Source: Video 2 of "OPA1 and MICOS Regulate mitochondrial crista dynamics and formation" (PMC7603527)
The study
The authors use a fast super-resolution light microscope (Hessian structured illumination microscopy, Hessian-SIM), together with electron microscopy, to look at cristae, the internal membrane compartments of mitochondria, in cultured mammalian cells. They compare normal cells with cells lacking particular mitochondrial proteins.

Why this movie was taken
It shows live wild-type mouse embryonic fibroblasts (MEFs), the normal comparison for MEFs lacking the inner-membrane protein OPA1, which are shown in a separate movie. Mitochondria are stained with MitoTracker Green (250 nM, 15 min), shown in greyscale; the dye labels the cristae and the inner boundary membrane, the part of the inner membrane that lines the mitochondrion's edge. Single panel. Each super-resolution frame is built from nine raw images of 10 ms exposure and acquired over 100 ms. There are 100 frames; the printed clock runs from 0.1 to 10.0 (s). Scale bar 1 µm. A red arrowhead is drawn on the first frame; the legend does not say what it marks.

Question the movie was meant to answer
In wild-type cells, how are the cristae arranged, and what, if anything, changes in their shape, length, position or contacts over about ten seconds?

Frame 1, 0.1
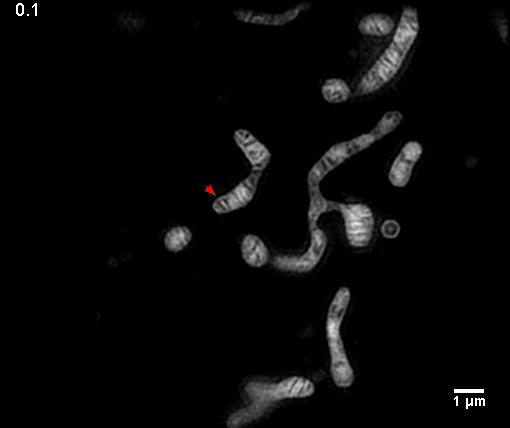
These fibroblast mitochondria keep their inner membrane in two connected parts: the boundary membrane lining the edge and the cristae folded into the matrix, which carry most of the respiratory chain and ATP synthase. From other work, MICOS and OPA1 hold the narrow junctions where cristae leave the boundary membrane, ATP synthase dimers curve the crista rims, and OPA1 also fuses inner membranes (PMC8301002). With OPA1 present, the movie asks whether that architecture stays fixed or remodels within seconds.

At the start, the cristae are mostly stacked across the organelle's short axis: MitoTracker Green picks out ladder-like bands separated by dark gaps, presumably matrix, most regularly in the wide lobe on the side branch of the long central mitochondrion and in the thick rod near the top. Packing varies within a single organelle. The bent mitochondrion has crowded bands along its arms but wider gaps near its ends; the arrowhead points at one bright crista about 0.4 µm from its tip, with a gap on each side. The narrow necks of the branched one show few resolvable cristae. Rounder mitochondria hold oblique or crossing cristae, perhaps because they are seen at another angle. The small ring beside the wide lobe, about 0.5 µm across, could be a tiny mitochondrion or a stained vesicle. Smooth, hazy stretches are probably out of focus rather than cristae-free.

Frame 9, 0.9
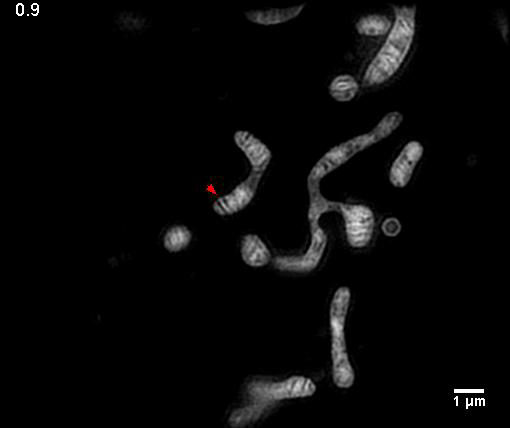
Cristae are already being rearranged within the first second, while the stacked layout as a whole holds. The arrowed crista keeps its place about 0.35 µm from the tip but appears to lengthen: at 0.1 it is a short bar inside the organelle, and by 0.7–0.9 it spans almost the full 0.65 µm width, with a sharp matrix gap on each side. The outline hardly moves, so the crista probably extended or tilted into the focal plane; the two cannot be told apart here. At the opposite end of the same mitochondrion, wide gaps between cristae persist.

The small round mitochondrion near the thick rod goes from indistinct oblique cristae to clear parallel bands as it moves about 0.3 µm toward the rod, whose tip withdraws and becomes blunter. Its whole pattern changes together, so the organelle probably rolled, which supports viewing angle as a reason round mitochondria look disordered. The rod's bands also lose regularity near that tip, perhaps because the matrix and membranes are deformed together. In contrast, the wide lobe keeps its dense stack, so remodelling is local. No crista fusion or division can be resolved.

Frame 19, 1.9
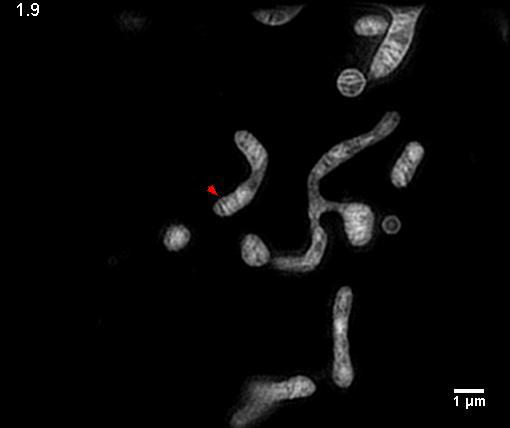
Matrix gaps between cristae are closing at several mitochondrial ends while the cristae beside them stay put, so the spacing of a stack can change within a second. At the arrowed tip, both gaps flanking the marked crista remain to about 1.3; the inner one then fills and the outer one narrows by 1.9, yet the crista itself still spans the organelle at the same 0.35 µm from the tip. The gaps at the opposite end of that mitochondrion also fill in, and the bottom mitochondrion swaps the coarse, oblique bands at its sharp tip for a finer pattern. Neighbouring cristae probably slide or tilt into the gaps, although a tilt of the whole tip relative to the focal plane could look similar. No new crista can be traced forming.

The round mitochondrion travels another 0.3 µm alongside the withdrawing rod tip, which suggests shared cytoskeletal or cytoplasmic movement. Its boundary membrane now forms a sharp ring, with several cristae appearing to span it; continued rolling or a better focal section may have exposed them.

The wide lobe's stack, steady earlier, loses its ladder: the bands in its outer half become wavy and turn about 30° oblique, though they stay dense. The bent mitochondrion's elbow also relaxes into a smoother curve.

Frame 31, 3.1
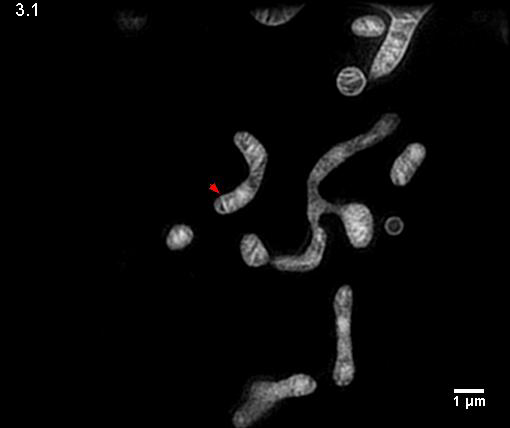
Neighbouring cristae can meet and part again within half a second. At the arrowed tip, the crista next to the marked one slides tipward from about 2.4, closing their separation from roughly 0.2 to 0.13 µm, and at 2.8 the two join midway with almost no dark gap between them. The marked crista is tilted by some 15–20° at 2.9 and square again by about 3.2; by 3.1 a clear gap has returned. From other work, reversible merging and splitting of cristae on this timescale has been reported (PMC8301002), but here contact could equally be overlap within one optical section. The matrix gap at the extreme end widens as the pair separates.

The oval mitochondrion at the end of the branched one's lower arm resolves from a mottled interior into cristae that appear to converge in a wedge around 2.5–2.7, then into more parallel oblique bands. The same doubt about overlap applies.

The round mitochondrion beside the rod nearly stops travelling, yet its spanning cristae tilt and curve, so their rearrangement does not require the organelle to move along. The wide lobe stays densely packed but now looks mottled rather than stacked.

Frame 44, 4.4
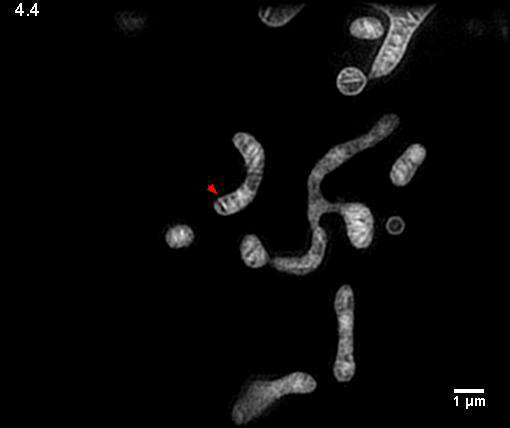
The marked crista at the arrowed tip persists while the matrix around it is redistributed, which shows that an existing crista can keep its place rather than being replaced. It stays close to square across the organelle, about 0.35 µm from the tip, dims briefly near 3.8 and is sharp again by 4.0. Matrix gaps then open on its inner side, so it again stands between two dark spaces. The tip barely moves; the brief dimming is probably tilt or focus rather than loss.

In the stationary round mitochondrion, the lowest of the curved, tilted cristae can be followed as it straightens and comes to span the middle by 4.4, with fainter bands on one side of it and a wide, crista-poor matrix on the other. From about 3.7 a faint bridge, little more than 0.1 µm wide, links its edge to the rod's tip, the first clear sign that the two touch. The wide lobe's dense packing gains a small dark matrix gap from about 3.7, so even tight packing can loosen locally.

The lower rod-shaped mitochondrion shortens as its lower end withdraws roughly 0.15 µm, and its upper bulb shows a lengthwise gap by 4.4. Cristae there are therefore not all transverse, perhaps because the membranes reorient as the tube changes shape.

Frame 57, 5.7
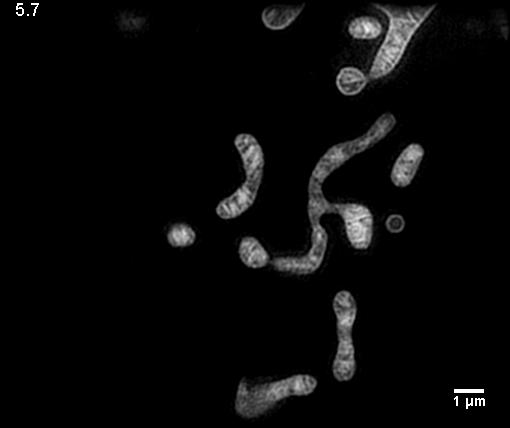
The marked crista at the arrowed tip no longer appears to reach both walls. From about 5.0 its far end, on the side away from the arrowhead, stops short of the boundary membrane, so it spans about 0.5 µm of a 0.7 µm width, while the matrix gap on its tip side narrows. Shortening or detachment on that side would look like this, and so would that end tilting out of the focal plane. The arm is also beginning to swing. The crista is still recognisable at 5.7 among more evenly spaced neighbours.

The bottom mitochondrion reorganises its hazy end: the end withdraws, sharpens and, from about 5.3, sends a short pointed stub out of its corner.

The lower rod-shaped mitochondrion's upper end withdraws about 0.2 µm while the lower end holds, and the upper bulb swells from about 0.67 to 0.79 µm although the middle stays near 0.5 µm. Its lengthwise gap breaks into mottled, oblique bands, consistent with cristae being reoriented as the tube deforms.

In the round mitochondrion, the straight crista persists and is joined by others that by 5.7 converge where the boundary membrane draws toward the rod, as the bridge between the two widens to about 0.3 µm. This favours a real connection, but neither fusion nor crista merging is shown. The oval mitochondrion's oblique gap partly fills in.

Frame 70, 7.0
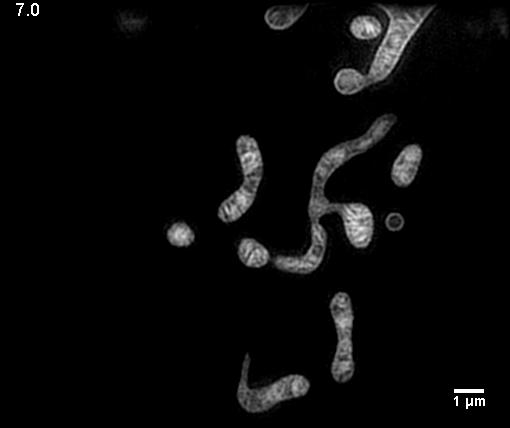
The mitochondrion at the bottom of the field draws its new stub out into a thin tubule, which lengthens by about 0.8 µm in 1.3 s while the opposite tip withdraws about 0.2 µm. From other work, KIF5B (kinesin-1) pulls such tubules out of mitochondria along microtubules (PMC7478960), and an advance of about 0.6 µm/s would fit. Residual haze sharpens too, so focus may add a little, but the tip advances steadily through sharp frames. The tubule is too narrow to resolve cristae.

The round mitochondrion becomes pear-shaped as its neck toward the rod broadens to about 0.4 µm, strengthening the case for a physical connection. Its bands persist past 6.3, then fade to a nearly even interior, more likely tilt or defocus than crista loss.

The wide lobe regains order: transverse bands return to its outer half while a set of oblique cristae appears beside its stalk by 7.0. In the oval mitochondrion, an oblique matrix gap reopens around 6.3–6.6 between bright cristae and persists. The lower rod's waist narrows slightly near 6.3 and recovers without dividing, while a transverse gap opens in its upper bulb and breaks up by 7.0. At the formerly arrowed tip the arm swings and the same crista, still short of one wall, now leans obliquely beside a neighbour.

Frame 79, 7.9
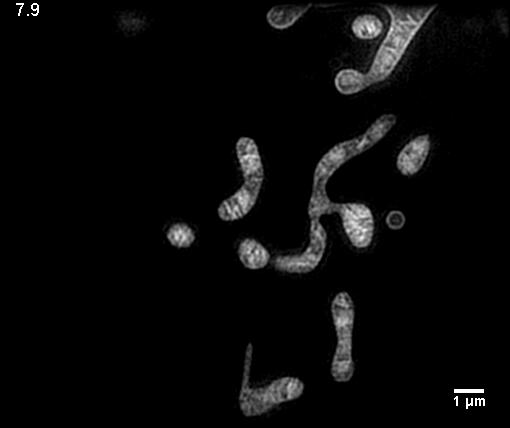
The isolated oval mitochondrion beside the branched one's upper arm is now being hauled along, probably by motors pulling at one end. Its leading end sharpens to a point by about 7.3, and the whole organelle moves about 0.4 µm along that axis, its trailing end following. Its cristae stay densely mottled, with no stack clearly lost.

The bottom mitochondrion's tubule lengthens another 0.3 µm, more slowly than before, as its base turns angular and the opposite tip withdraws about 0.2 µm. The base reshaping favours real pulling over focus alone. Transverse cristae sharpen at the withdrawing tip.

Below the branched mitochondrion's junction, lengthwise and crossing cristae show most clearly around 7.3–7.7, and a bright oblique crista appears in the upper arm from 7.5. Crossing may be overlap rather than contact; the same holds at the formerly arrowed tip, where the marked crista and its neighbour converge in a V around 7.3 and part again as the gap beside them narrows. The oval mitochondrion's oblique gap at the lower branch fades by 7.9. The lower rod's waist stays open without dividing.

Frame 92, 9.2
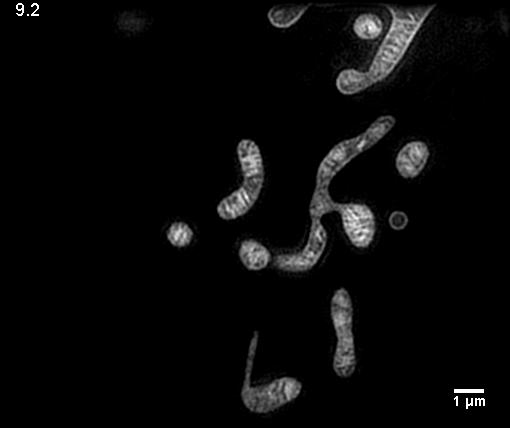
The isolated oval mitochondrion is no longer being hauled: it advances about 0.1 µm more to 8.3, then its pointed leading end blunts and it slips back roughly 0.2 µm, leaving a rounder organelle by 9.2. Motors probably detached, letting membrane tension round it up. Its dense mottle opens into oblique cristae with matrix gaps between them, so crista layout may follow the organelle's shape, though a roll could look similar.

The bottom mitochondrion's tubule extends about another 0.4 µm and its angular base becomes rounded, consistent with membrane being drawn into the tubule.

The wide lobe rearranges its cristae inside an outline that changes little: they appear to converge obliquely, like a fan, around 8.3–8.5, and from 8.8 a dark matrix gap opens in the outer part and is still present at 9.2, beside the oblique cristae near the stalk. Contact is possible, but overlap in projection is not excluded. Near the bent mitochondrion's elbow, a few bright transverse cristae become crisp from about 8.7. Lengthwise cristae persist below the branch junction, while the thick rod regains a regular transverse ladder. Disorder there is therefore reversible. The lower rod shifts upward by about 0.15 µm and its middle widens without dividing.

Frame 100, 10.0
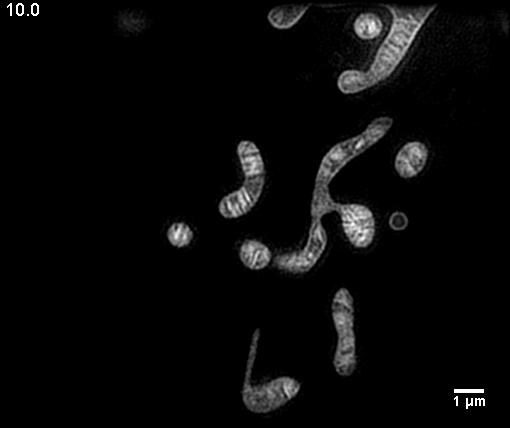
Cristae keep moving while most of their mitochondria hold still, and the tubule that had been growing from the bottom mitochondrion nearly stalls (about 0.1 µm here), so pulling has probably eased. Both arms of the bent mitochondrion show bright transverse cristae separated by distinct matrix gaps, sharpening toward both ends from about 9.6. The oval mitochondrion at the lower branch changes from mottled to oblique parallel cristae by 9.9, its second or third such opening, so this layout recurs. Slight rolling or focus could add to both.

In the wide lobe, the oblique cristae beside the stalk become brightest around 9.6–9.8 and remain at 10.0, with transverse bands across from them and the small matrix gap still open. Two orientations therefore coexist in one compartment; contact between them remains unproven. Below the branch junction, lengthwise cristae draw together toward the narrow neck, while the lower rod's upper bulb gains oblique bands. The round mitochondrion stays continuous in outline with the rod through a neck about 0.5 µm wide.

Over ten seconds, then, these wild-type cristae stay mostly transverse and stacked, yet their tilt, apparent length and spacing fluctuate locally and often reversibly; the crista first marked by the arrowhead can be followed almost throughout, at about 0.4 µm from its tip. No crista fusion or division, and no mitochondrial division, was resolved.

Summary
In these wild-type fibroblasts, the inner membrane lines each mitochondrion and folds into cristae, which carry most of the respiratory machinery. From other work, MICOS, OPA1 and ATP synthase shape those folds. At 0.1 s most cristae form transverse stacks, clearest in the wide side lobe and thick rod, while rounder mitochondria show oblique patterns. The cristae then shift within seconds. The arrowed crista keeps its place about 0.4 µm from the tip almost throughout, while its apparent length, its tilt and the matrix gaps beside it change; a neighbour meets it at 2.8 and parts by 3.1. The wide lobe stays dense but loses its ladder by 1.9–3.1, then regains transverse bands by 7.0 alongside oblique cristae near its stalk, with a matrix gap from 8.8. Whole organelles also deform: the round mitochondrion, separated from the rod by a gap at the start, is linked by a thin bridge from about 3.7 that widens to about 0.4 µm by 7.0. The bottom mitochondrion draws out a thin tubule from about 5.3 that nearly stalls by 10.0. No mitochondrion visibly divides.

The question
The movie answers partly. It clearly shows mainly transverse, stacked cristae with local oblique or lengthwise exceptions (0.1, 10.0). It also shows tilt and spacing changing reversibly within about a second, best at the arrowed tip (1.9–4.4), whose outline barely moves then; slight rolling or focal change could contribute. Length seems to change too: the arrowed crista goes from a short bar to almost full width by 0.9, and later stops short of one wall (about 5.0–7.5), but this cannot be separated from tilt. Cristae seem to touch at the arrowed tip (2.8, 7.3), in the oval mitochondrion (2.5–2.7) and in the wide lobe (8.3–8.5). Other work reports reversible crista merging and splitting within seconds (PMC8301002), but here fusion and division remain unproven. In the companion movie, OPA1-null mitochondria in view are mostly round, with sparse or ring-like internal membranes instead of stacks, so the regular stacking here probably depends on OPA1; one field of each cannot settle it.

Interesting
First, the round mitochondrion becomes continuous in outline with the rod (5.7, 7.9, 10.0) as its spanning cristae fade. Its neck widens steadily, from little over 0.1 µm near 4 s to about 0.5 µm at the end. This could be fusion, or the widening of a connection too thin or out of focus to see earlier. I am fairly confident of the broad neck, but not of fusion. Matrix-targeted photoactivatable GFP would show whether contents mix, and volume imaging could find an earlier bridge.

Second, the bottom mitochondrion's tubule grows to nearly 2 µm, at about 0.6 µm/s early on, as its body shortens and rounds, suggesting that motors pull membrane from the body. Extension is likely; the motor is a guess, though KIF5B drives such tubules in other cells (PMC7478960). Microtubule co-imaging, nocodazole and kinesin-1 (KIF5B) depletion would test it, and electron microscopy would show whether cristae enter.

Third, the small ring beside the wide lobe, about 0.5 µm across, keeps a stained rim without transverse cristae throughout. It could be a mitochondrion-derived vesicle or a swollen fragment; I am unsure which. Correlative electron microscopy and staining for TOM20, inner-membrane and matrix proteins would distinguish these.

